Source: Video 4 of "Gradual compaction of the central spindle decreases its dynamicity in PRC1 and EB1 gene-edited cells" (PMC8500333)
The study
The authors used CRISPR/Cas9 to put fluorescent tags on proteins at their own genomic loci in diploid human hTERT-RPE1 cells, and filmed living cells to measure how spindle proteins are distributed and turn over during mitosis. PRC1 is a protein that crosslinks microtubules in antiparallel configuration.

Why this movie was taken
It is the basic description of the cell line in which both PRC1 alleles carry an N-terminal mGFP tag, at close to the normal protein level. No drug treatment is tested; cells were synchronised with thymidine, then released before filming. Live spinning disk confocal, 63x objective, 37°C. Three panels: left, mGFP-PRC1 (green); middle, DNA stained with Hoechst 33342 (blue); right, merge. One frame every 30 s, 80 frames, printed clock (min:s) from 00:00 to 39:30. Scale bar 10 µm. The methods say three z planes 0.5 µm apart were recorded; how they were combined for display is not stated.

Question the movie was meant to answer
Where is PRC1 in the cell over the course of mitosis, and does its distribution change relative to the chromosomes?

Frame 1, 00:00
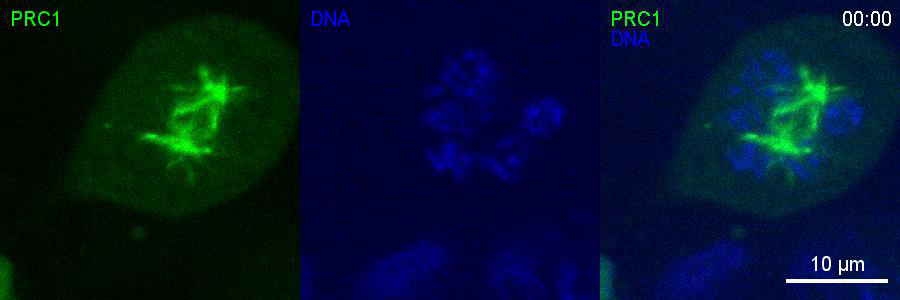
PRC1 is a dimeric crosslinker that prefers microtubules overlapping in opposite directions. Each dimer binds two microtubules, so where PRC1 sits reports largely on where the spindle's antiparallel overlaps lie. In other work, CDK1 phosphorylation restrains PRC1 until anaphase. After that, PRC1 and the kinesin KIF4A build the central spindle between the separating chromosomes, which helps keep the halves connected and recruit the cytokinesis machinery. PRC1 is also known earlier in mitosis, in bridging fibres that link sister kinetochore fibres. Because both alleles carry mGFP here, essentially all PRC1 is visible at near-normal levels, and the movie asks how it redistributes relative to the chromosomes.

The cell is in prometaphase. Its chromosomes are condensed into separate clumps, arranged around a DNA-poor centre and not yet aligned on a plate. A compact spindle has formed in that space: PRC1 decorates thick bundles joining two bright foci about 6 µm apart, probably the regions around the poles, with shorter fibres projecting outward among the chromosomes. PRC1 therefore already binds microtubules before anaphase and is not confined to a midzone; some of these bundles may be parallel. A dimmer pool fills the cytoplasm, presumably unbound PRC1 available for exchange.

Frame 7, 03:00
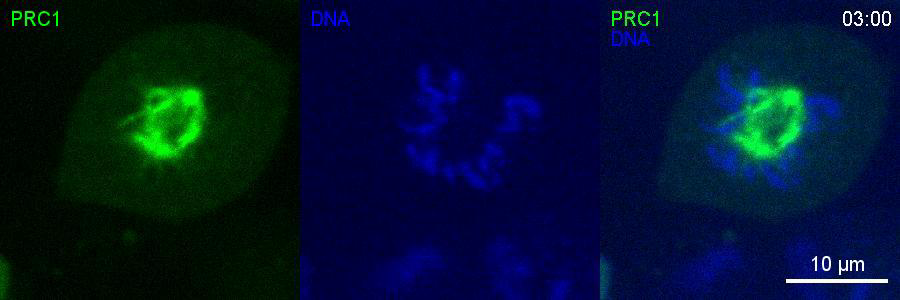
The spindle is filling out while the chromosomes stay arranged around it, so the cell is still in prometaphase. PRC1 began on a few separate bundles; over three minutes these thicken and join into a nearly continuous basket, bowed around a PRC1-poorer centre. The two bright foci remain about 6 µm apart, so the spindle is gaining or reorganising bundles without lengthening. Microtubule growth and sliding, with PRC1 crosslinking the new overlaps, would probably produce this.

Fibres projecting beyond the foci come and go between frames and are mostly gone by 03:00, consistent with dynamic microtubules that grow, shrink or swing out of focus.

The chromosomes now resolve as rods in an open horseshoe, many with arms pointing outward. In other human cells, chromosomes form such a ring around the early spindle, which exposes kinetochores to microtubules; polar ejection forces push arms outward. PRC1 lies mainly inside this ring, with no enrichment on the chromosomes themselves. The spindle may be tilted, so the foci remain only probable pole regions.

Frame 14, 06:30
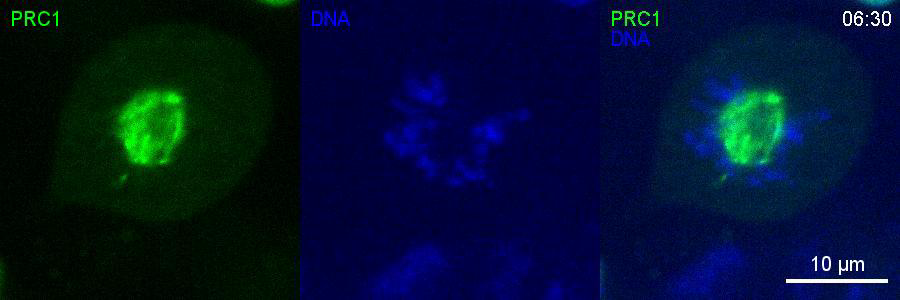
The spindle is changing from an open basket into a denser barrel, but the chromosomes have not congressed, so this is still prometaphase. PRC1 now marks several fine, roughly side-by-side bundles running between the probable poles, and they increasingly fill the PRC1-poor centre. One end stays a bright focus, while the other resolves into several bundle ends. The bundle array lengthens modestly, from about 6 to 7 µm, although tilt could contribute. New microtubules, crosslinked by PRC1 as they overlap, would probably explain this.

Before that, a PRC1-coated fibre grows a few micrometres out between the chromosomes within a minute, kinks by 04:00, and is largely gone by 05:30. It is probably a small microtubule bundle that buckled and then depolymerised or left the focal planes. Few such fibres remain, so bound PRC1 is now mostly inside the spindle.

The chromosomes keep their horseshoe around it, still with no PRC1 enrichment on them.

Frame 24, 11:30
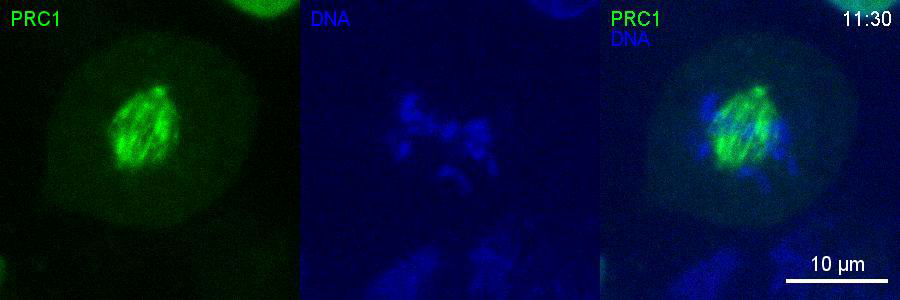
Congression is probably beginning, although the cell remains in prometaphase. The chromosomes hold their horseshoe until about 10:00. By 11:30 some lie across the formerly DNA-poor spindle centre, forming an irregular band roughly perpendicular to the spindle axis. Motors such as CENP-E and biorientation of sister kinetochores could drive this, but some chromosomes may simply have entered the focal planes. At least one chromosome still lies off the band, near the broader spindle end.

PRC1 bundles become more distinct and aligned from about 09:00, running lengthwise past or through this band. Many are probably bridging fibres that crosslink antiparallel microtubules between sister kinetochore fibres, but kinetochores are not labelled. The spindle becomes more elongated, extending from about 7 to 8 µm, mostly late in the interval; microtubule sliding or reduced tilt could explain this. PRC1 still marks one compact probable pole and shows neither a sharp midzone band nor chromosome enrichment.

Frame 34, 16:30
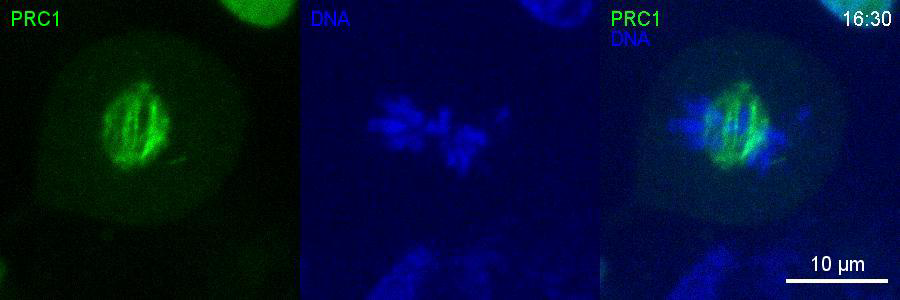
The cell is in late prometaphase, with congression well under way. The chromosome left near the broader spindle end moves toward the equator from about 13:00 and has merged with the band by 15:30, making simple entry into focus a less likely explanation for the alignment. By 16:30 the chromosomes form two dense groups flanking the spindle with a thinner link across it. One chromosome still lies apart at the edge, so there is no complete metaphase plate.

PRC1's balance along the spindle changes as the chromosomes align. The bright focus at the compact pole fades from about 12:30 to 15:00, and both ends become dimmer than the middle, where PRC1 stays on lengthwise bundles. Antiparallel overlaps probably become centred while near-pole bundles lose PRC1, although the pole may also drift out of focus. Total spindle PRC1 falls by about a fifth while a neighbouring nucleus stays equally bright. The spindle keeps its length, about 8 µm.

The bundles also merge, separate and shift within a minute or so, leaving lengthwise gaps, some occupied by DNA. They probably splay around chromosomes, as bridging fibres and their neighbours would. Short PRC1-bearing fibres appear outside the spindle at 12:00-12:30 and from 16:00, probably transient microtubule bundles. PRC1 is now weighted toward mid-spindle but forms no equatorial band.

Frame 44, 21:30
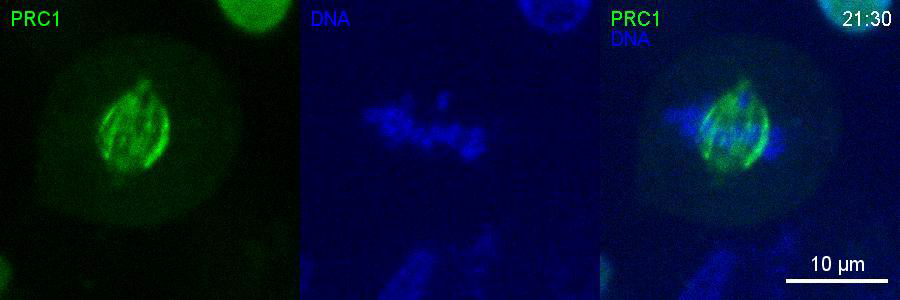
The chromosomes are consolidating into a metaphase plate, but one remains unaligned, so the cell is still in late prometaphase. The two flanking groups join across the spindle by about 19:00-20:00, then narrow into a continuous, slightly oblique band by 21:30. Biorientation and kinetochore-microtubule forces probably drive this. The outlying chromosome at the edge fades from view by 21:30, having either joined the band or left the focal planes.

Meanwhile, a rod-like chromosome extending from the centre of the band separates from it by about 19:00, toward the compact pole, and stays 2-3 µm off the plate. It may be attached mainly to that pole. In other cells, an incorrectly attached chromosome can keep the spindle checkpoint active and delay anaphase.

PRC1 bundles keep rearranging but still run lengthwise through the plate, with prominent bowed bundles along the spindle's flanks at 21:30. A PRC1-bearing fibre projects beyond the compact pole at 17:30-18:00, then disappears. Chromosome alignment has therefore not drawn PRC1 into an equatorial band.

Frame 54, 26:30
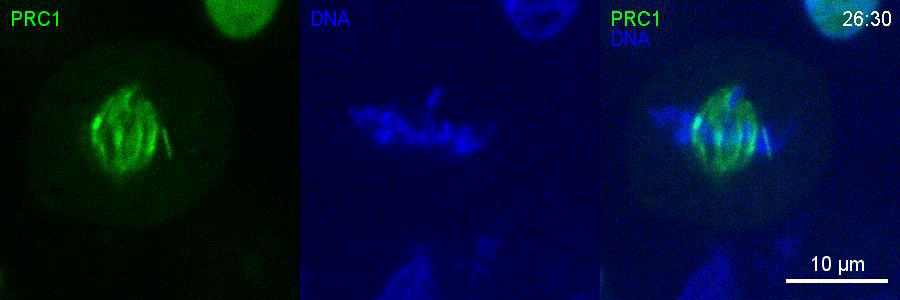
The cell is holding in late prometaphase: five minutes have passed with a nearly complete plate, and anaphase has not begun. One rod-like chromosome still lies between the plate and the compact pole, with no clear net movement toward the equator. It may lack stable biorientation, a plausible reason for the delay, but a faint DNA link to the plate at 25:30-26:30 means it could also be the long arm of an aligned chromosome; kinetochores are not labelled. Faint DNA also reappears beyond the plate's edge, so the outlying chromosome had probably left the focal planes.

The spindle keeps its length of about 8 µm while its PRC1 bundles rearrange from minute to minute. By 25:30 four or five resolve as lengthwise fibres crossing the plate. PRC1 is fainter toward both ends than along these bundles, consistent with long antiparallel overlaps, probably including bridging fibres. In metaphase U2OS cells, PRC1 streaks average about 3.8 µm (PMC7924949), so the weaker PRC1 nearer the poles may lie outside the main overlaps.

A PRC1-coated fibre splays from the spindle's flank by 24:30, appears separate and curved at 25:30, and is shorter and straighter beside the plate's edge by 26:30. It is probably a bundle that lost its lateral crosslinks, although its connections may lie outside the focal planes.

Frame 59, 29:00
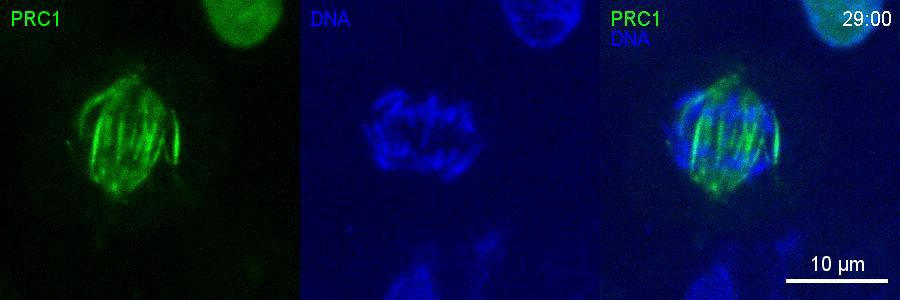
The cell has entered anaphase. The plate is still intact at 27:30, loosens and begins to split at 28:00, and by 29:00 two chromosome sets lie about 4-5 µm apart. APC/C has presumably triggered separase to cleave cohesin and cyclin B destruction to lower CDK1. The PRC1-marked spindle lengthens from about 10 to 12.5 µm over the last 90 s, so pole separation probably accompanies chromatid movement.

PRC1 moves from the cytoplasm onto the spindle. From 26:30 to 29:00 its cytoplasmic signal falls by more than a third while total spindle PRC1 rises by about half; the neighbouring nucleus dims only slightly, so bleaching explains little of this. The rise is under way by 27:30, before chromatids visibly part, as expected when falling CDK1 activity relieves PRC1's phosphorylation. Individual bundles stand out more sharply from 28:00. They span the gap and pass beyond both sets, without a compact midzone yet. The fibre beside the spindle has persisted, lengthened and brightened.

The off-plate rod meets the plate by 27:00-27:30, before separation, so its failed attachment now looks less certain. DNA still reaches into the gap from that side, perhaps a trailing arm or lagging chromatid.

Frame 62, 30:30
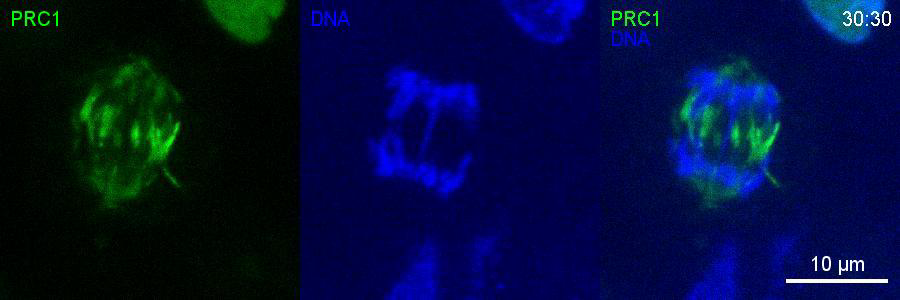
The cell is well into anaphase, and its central spindle is starting to form. The two chromosome sets move from about 4.5 to 7 µm apart in 90 s, while the PRC1-marked spindle lengthens from about 12.5 to 15 µm, so pole separation probably accounts for much of the chromatid movement.

PRC1 still lies mainly on long lengthwise bundles at 29:30, but by 30:30 it is concentrated in shorter, bright segments between the chromosome sets, with a weaker signal remaining toward the poles. Outward sliding would shorten the antiparallel overlaps; in other cells, PRC1-bound KIF4A also limits microtubule growth there. Either could explain this first midzone concentration, though the segments are not yet a compact midzone.

On one flank, bright bundles converge by 30:30 on a thin PRC1-bearing fibre that projects outward.

The DNA in the gap has stretched into a thin thread nearly reaching the opposite set, so a chromatin bridge now seems likelier than a lagging chromatid, although a long trailing arm remains possible.

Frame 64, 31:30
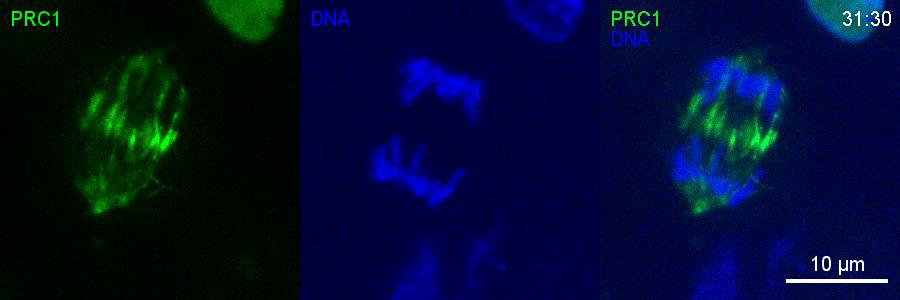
Anaphase continues, and the DNA thread across the gap lets go. At 30:30 it joins one chromosome set and nearly reaches the other. By 31:00 it is rooted in that second set with a free end in mid-gap, and by 31:30 it has shortened toward it. Sister arms that were the last to disentangle, perhaps through topoisomerase II, would explain this, so my chromatin bridge was at most transient, although part of the thread may have left the focal planes.

The sets separate from about 7 to 9.5 µm while the PRC1-marked spindle lengthens from about 15 to 16.5 µm, so pole separation probably still contributes.

PRC1 remains brightest on short, staggered bundle segments between the sets, probably shrinking antiparallel overlaps. Weaker PRC1 still marks thin bundles running poleward past the chromosomes, clearest at 31:30, so its equatorial bias is partial. The projecting fibre shortens and nearly disappears, having probably depolymerised, lost PRC1 or left focus.

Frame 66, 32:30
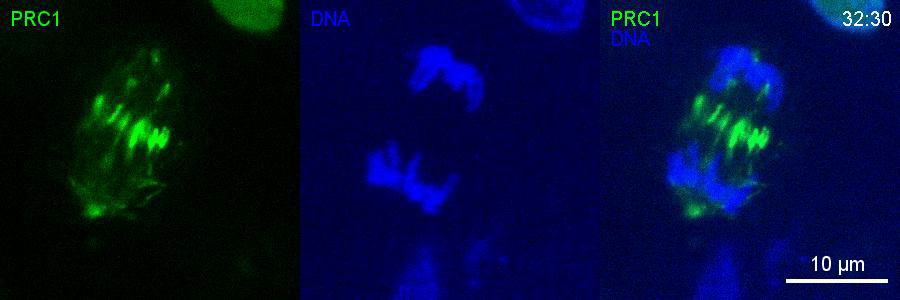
The cell is in late anaphase and is sharpening its central spindle. PRC1 bundle segments between the chromosome sets become shorter, brighter and better aligned by 32:00, and by 32:30 they form a row of separate rods, mostly 1-3 µm long, across the spindle. PRC1 is brightest toward one flank. Overlaps shortening by sliding, together with KIF4A-driven enrichment at microtubule plus ends, would probably explain this.

The two poles now differ in the reverse sense from prometaphase. Behind the chromosome set nearest the formerly compact pole, PRC1 drops by about a third in a minute. The opposite pole, broader before anaphase, keeps a bright focus and its overall PRC1; here it is called the bright pole. Tilt or focus could contribute.

The chromosome sets separate from about 9.5 to 11 µm, while the PRC1-marked spindle lengthens from about 16.5 to nearly 18 µm. Pole separation therefore probably continues, with chromatids perhaps also moving closer to the fading pole.

The gap between the sets is free of a DNA bridge in view, although arms still trail into it from the bright-pole set. Short PRC1-coated fibres brighten beside that set, so relocation to the midzone remains incomplete.

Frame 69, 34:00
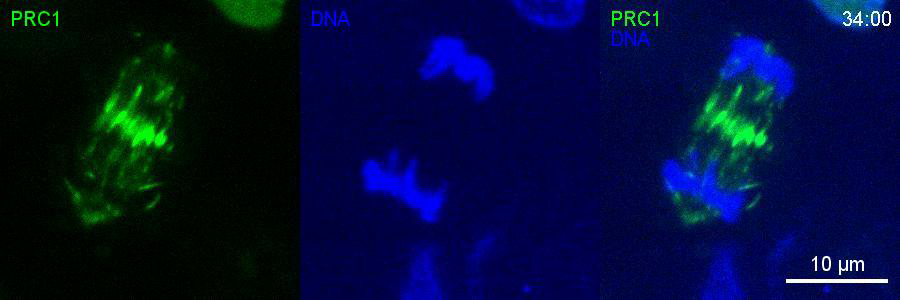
The cell is in late anaphase and is consolidating its central spindle. The separate PRC1 rods midway between the chromosome sets draw together by 33:00-33:30, and by 34:00 they form a nearly continuous, slightly oblique band of bright segments. Progressive alignment of shortening antiparallel overlaps, with PRC1 and KIF4A gathering at interdigitating plus ends, would probably explain this. Some bundles remain out of register, lying nearer the set away from the bright pole, and weaker PRC1 extends poleward from the band.

The sets separate from about 11 to 13 µm while the PRC1-marked spindle lengthens from nearly 18 to about 19.5 µm, so pole separation probably accounts for most of this movement. Arms trailing from the bright-pole set shorten as the chromosomes gather closer together.

At the bright pole, PRC1 fades from a compact focus into several weaker patches, although short fibres persist beside the chromosomes. Relocation is therefore advanced but incomplete. Cytoplasmic PRC1, which outlines the cell, is now too faint to show clearly whether a furrow has begun.

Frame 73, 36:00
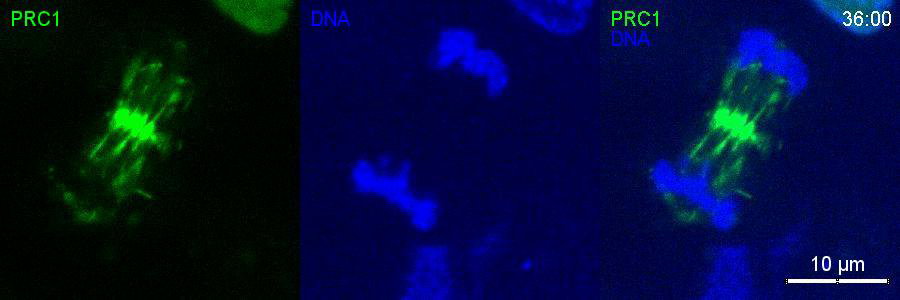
The cell is moving from late anaphase toward telophase and is compacting its central spindle into one dense midzone. PRC1 segments fuse into a solid band by about 34:30-35:00, and the separate flank segment joins it by 35:30. The band then narrows across the spindle axis, from about 6.5 to under 5 µm. Lateral bundling of antiparallel overlaps could achieve this, probably helped by an ingressing furrow: by 36:00 faint cytoplasmic PRC1 remains beside both chromosome sets but drops toward background beside the band, most clearly on one flank, suggesting that the cell has a waist there. The cortex itself is not labelled.

Thin PRC1-bearing bundles run from the band toward both chromosome sets, clearest from 35:00. They may be weaker overlaps or PRC1 being carried to plus ends, for instance by KIF4A, and they show that PRC1 is still not confined to the midzone.

The sets separate from about 13 to 15 µm, and the arms trailing from the bright-pole set shorten. PRC1 at the bright pole fades further, though a short fibre persists beside the chromosomes.

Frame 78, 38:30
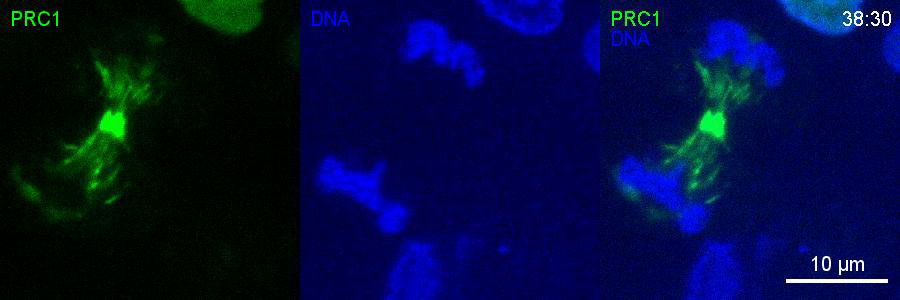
The cell is probably in early telophase, with a cytokinetic furrow pinching its central spindle. The PRC1 midzone narrows steadily from just under 5 to about 2.5 µm, while the flanking bundles, nearly parallel at 36:00, fan out from it in an hourglass shape by 38:00-38:30. An actomyosin ring squeezing the overlaps together would explain this convergence better than lateral crosslinking alone. Faint cytoplasmic PRC1 supports it, staying near background on both sides of the midzone but higher around each chromosome set, although the cortex is unlabelled.

The chromosome sets separate only slightly, from about 15 to 16 µm, so segregation is slowing while compaction continues. Neither set has clearly decondensed or accumulated PRC1.

PRC1 still coats short, splayed bundles on both sides of the midzone. The fibre beside the bright-pole set fades by about 37:30, while others appear nearby, directed toward the midzone, suggesting continued microtubule turnover. A weak PRC1 arc also persists on that set's poleward side, so the fading of the pole focus has not led to complete loss.

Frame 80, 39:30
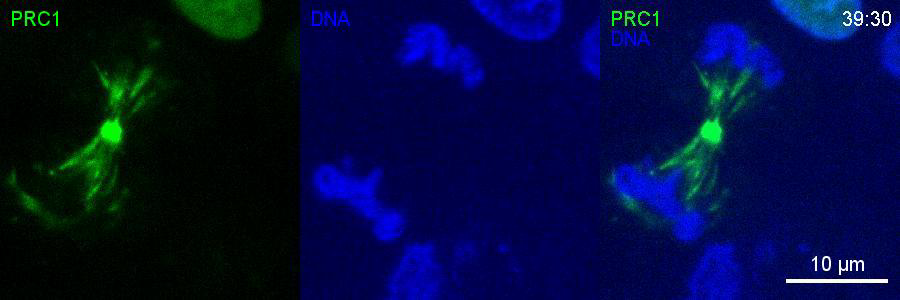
The cell is probably still in early telophase as the movie ends, with furrowing squeezing its central spindle toward the structure that will become the midbody. The PRC1 midzone shrinks from about 2.5 to 2 µm across and rounds up, while the bundles on either side keep their hourglass shape. The chromosome sets stay about 16 µm apart, so separation has nearly stopped while compaction continues.

PRC1 has not withdrawn entirely into that midzone. Short fragments on both sides give way to longer, straighter bundles reaching toward the chromosomes, probably through continued microtubule growth and bundling. The arc poleward of the bright-pole set becomes more continuous by 39:00 and somewhat brighter, so that pool is not simply fading; it may mark microtubules around the pole. Only a small, weak patch lies behind the other set.

Both chromosome sets remain condensed and without PRC1 enrichment, unlike the neighbouring interphase nucleus, which is filled with PRC1. Nuclear re-accumulation has therefore not visibly begun. Across this mitosis, PRC1 moves from lengthwise spindle bundles, at first bright near the poles, to a strong, though incomplete, midzone concentration after chromosome separation.

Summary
PRC1 crosslinks antiparallel microtubules, so its position largely reports spindle overlaps, although tubulin is unlabelled. At 00:00 this prometaphase cell holds PRC1 on thick spindle bundles, brightest near the probable poles, and in a cytoplasmic pool. The bundles fill into a barrel as chromosomes congress, mainly from 10:00 to 21:30; between about 12:30 and 15:00 the poles dim and the middle of the spindle becomes brightest. One chromosome, or its arm, still lies off the plate at 26:30, then meets it before anaphase, which begins around 28:00.

By 29:00 total PRC1 on the spindle has risen by about half and the cytoplasmic pool has fallen by more than a third, as expected if falling CDK1 activity releases PRC1 to bind. As the chromosome sets move from 4-5 to about 13 µm apart by 34:00, bound PRC1 shortens into rods and then a band. Antiparallel sliding and KIF4A are likely causes. The band fuses by about 35:00 and narrows to 2 µm by 39:30, probably squeezed by a furrow. The spindle thus keeps PRC1-crosslinked bundles throughout while its overlaps become concentrated between the separating chromosomes.

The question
The movie answers this clearly for one cell, from prometaphase to early telophase. PRC1 lies on spindle bundles before anaphase, surrounded by chromosomes at 00:00 and running lengthwise through the forming plate at 16:30, weighted toward mid-spindle but without a midzone band. At 29:00 it still spans and passes beyond both chromosome sets. Concentration in short segments between the sets appears by 30:30, a band by 34:00 and a compact midzone by 39:30, with weaker PRC1 remaining on flanking bundles and near one pole. PRC1 never visibly enriches on chromosomes. Mitotic entry, abscission and nuclear return are not shown in this cell, and few focal planes, one cell and no tubulin marker limit generality.

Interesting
1. The cytoplasmic PRC1 pool drops by more than half between 26:30 and 30:00 while a neighbouring nucleus dims by only about 5%, so much of the pool may load onto microtubules within minutes. I am confident of the dimming, less of the cause. Whole-volume quantification, FRAP and acute CDK1 inhibition would test it.

2. A PRC1-bearing fibre splays from the spindle's flank by 24:30 and brightens by 29:00. It could be an overlap stabilised by PRC1 outside the main spindle. The fibre is clear; its polarity and connections are not. Tubulin and EB3 imaging in full volumes, or electron tomography, could resolve them.

3. The poles swap: the one with the compact PRC1 focus in prometaphase is the dimmer in late anaphase, and at 39:30 a PRC1 arc lies behind the opposite chromosome set, with only a weak patch behind this one. The arc may mark polar microtubules bound by PRC1 despite the midzone, or reflect pole asymmetry. I am unsure, because one pole may be tilted out of focus. Full volumes in many cells, with centrosome-age markers and KIF4A depletion, would help.

